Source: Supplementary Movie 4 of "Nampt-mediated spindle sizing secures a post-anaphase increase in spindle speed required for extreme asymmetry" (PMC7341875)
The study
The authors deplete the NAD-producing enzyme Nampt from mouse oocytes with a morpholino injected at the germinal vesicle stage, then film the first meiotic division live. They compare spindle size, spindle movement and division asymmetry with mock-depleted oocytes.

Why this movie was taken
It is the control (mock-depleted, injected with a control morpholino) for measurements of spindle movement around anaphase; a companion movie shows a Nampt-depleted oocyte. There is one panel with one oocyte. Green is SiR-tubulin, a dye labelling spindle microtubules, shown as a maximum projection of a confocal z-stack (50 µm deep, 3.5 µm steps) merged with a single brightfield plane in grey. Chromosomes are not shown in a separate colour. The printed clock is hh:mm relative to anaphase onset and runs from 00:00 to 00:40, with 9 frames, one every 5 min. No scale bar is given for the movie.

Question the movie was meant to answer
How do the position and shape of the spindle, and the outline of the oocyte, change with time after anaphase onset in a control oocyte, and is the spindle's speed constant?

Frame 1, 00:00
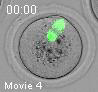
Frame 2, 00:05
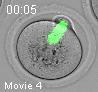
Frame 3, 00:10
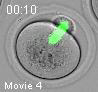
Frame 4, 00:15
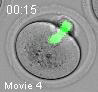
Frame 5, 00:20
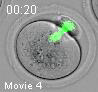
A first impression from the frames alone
The cortex remodels first and the spindle moves second, so bulge and spindle travel are separated in time. Seen: by 00:05 the cortex over the outer pole is a bulge, and by 00:10 both flanks are notched, while the inner spindle end has barely moved from the opposite cortex. Its main advance comes between 00:15 and 00:25, when the neck is already tight and the oocyte outline nearly fixed. Known: other work reports actin-driven spindle displacement after anaphase onset. Inference: the early polar body may form by cortex being drawn inward around a parked spindle. The later step could then be a separate process, such as a push from behind, forward flow through the neck, or release of a restraint. A measurement against the membrane would mix these two phases.

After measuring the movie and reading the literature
Bulge appears before the spindle's net forward travel
In all three control mouse eggs filmed, the polar body bulge is already there while the middle of the spindle has hardly moved forward, but the paper already reports and plots this early lag, and the long 10-15 minute pause is seen in only one of them.

What cannot be tested comes first. These are 2D projections at 5-min intervals, so spindle tilt and the order of events inside the first interval remain open, and no movie perturbs the cortex or actin.

To expel a polar body, the mouse oocyte pushes half its anaphase spindle into a small bulge. The first reader saw the bulge come first and spindle travel second. The order is seen in 3 of 3 control oocytes, one of them by a single frame. In Movie 4 the spindle centroid gains only 0.4-1.7 px in the first 10 min and 5.2-7.0 px in the next 15, at all 5 thresholds, while most of the flank retraction is over by 10 min. In Movie 6 the chromosome midpoint does not move between 00:00 and 00:05, although a bulge is present, then gains about 4 px.

'Parked' is too strong. The outer end of the spindle advances from the start, and the spindle lengthens by 3.7 px, so elongation backwards probably hides migration at the inner end. The long pause is in 1 of 2 timed controls. I had suggested that the later inner-end surge was largely microtubule loss; Movie 6 speaks against that up to 00:20, when the tubulin end moves 5.5 px and the inner chromosomes over 4 px. They part only later. The later advance is therefore probably mostly real, which favours the first reader on that point. A separate second force is untested.

The paper states that control spindles move less in the first 5 min than in the second and plots it (Fig. 4c,d). The nearest earlier work, PMC6168559, dates protrusion to after anaphase onset, assigns 5.3 µm of its height to oocyte retraction, and finds no sustained protrusion without a spindle. That argues against an independent cortical step. What is left as new is only finer timing, in three oocytes.

One side lead remains. As the bulge appears, the spindle centre steps forward in 0 of 3 controls: sideways in Movie 4, backward in Movies 6 and 2. The published track of the Movie 4 oocyte has the same bend (r=0.92 by hand-read marks). Some of the published speed peak may thus not be travel into the bulge. Against it: oocyte recoil explains 1 of 3, a depleted oocyte also steps back, and my 2D speeds fall short of the published mean. I give it one in four. Cortex-referenced 3D chromosome tracks would decide.

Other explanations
1. Cortex is drawn inward around a parked spindle, then a separate push (first reader), about 20%. For: flank retraction is mostly done by 00:10 in Movie 4; in Movie 6 the bulge apex stays at the same radius while the oocyte moves back about 4 px. Against: outer pole and outer chromosomes move outward in both; PMC6168559 finds no sustained protrusion without a spindle (nocodazole 0 of 16), and attributes 5.3 of about 18 µm of height to oocyte retraction. 3 of those 16 did make small transient protrusions, which is weakly for the rival. A separate second force is untested.
2. Tilt in projection, about 10% as main cause. Untestable here; the paper's means (Fig. 4c,d) show a lag independently.
3. Field drift: excluded above 1.5 px.
4. Threshold: changes sizes, not the 0-10 versus 10-25 min contrast (5 of 5).
5. Five-minute sampling: the order of bulge and spindle within the first interval cannot be resolved.

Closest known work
Nearest: PMC6168559 (opened), same lab, MI mouse oocytes. Protrusion first appears during anaphase-1, never before anaphase (20 of 20); concludes the spindle does not enter a pre-formed protrusion; height split into elongation, 5.3 µm retraction and 8-9 µm spindle travel. Left over: bulge-versus-midpoint order in the first 5-10 min, here in three oocytes only and below proper time resolution.
PMC7341875 (source, opened): the lag itself.
PMC3179692 (opened): MII, cap protrusion and midzone furrowing as distinct forces, one pole dragged by the cap. Same cortex-leads idea, different division.
PMC3690527 (opened): Cdc42/N-WASP cap needed for second, apparently not first, polar body protrusion.
PMC8448345 (abstract only): MII rotation.
A search for oocyte recoil in speed tracking returned no matching title.

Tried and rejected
'About half of the inner-end surge is microtubule loss': withdrawn for 00:05-00:20, kept only after 00:20 and only in Movie 6. 'Recoil of the whole oocyte in all three controls': rejected, 1 of 3. 'Largest step of the movie' for Movie 4: threshold-dependent, dropped. 'First post-onset step' for Movie 2: corrected from Fig. 2a. Automatic opposite-cortex finding fails on many rays in Movies 5 and 7 and the Movie 5 drift fit is poor (correlation about 0.5), so only raw lab steps are used there. Movie 7 chromosomes too weak to track. Bulge apex in Movie 4 ambiguous (dark rim or bright halo), so no apex-to-pole gap is claimed.

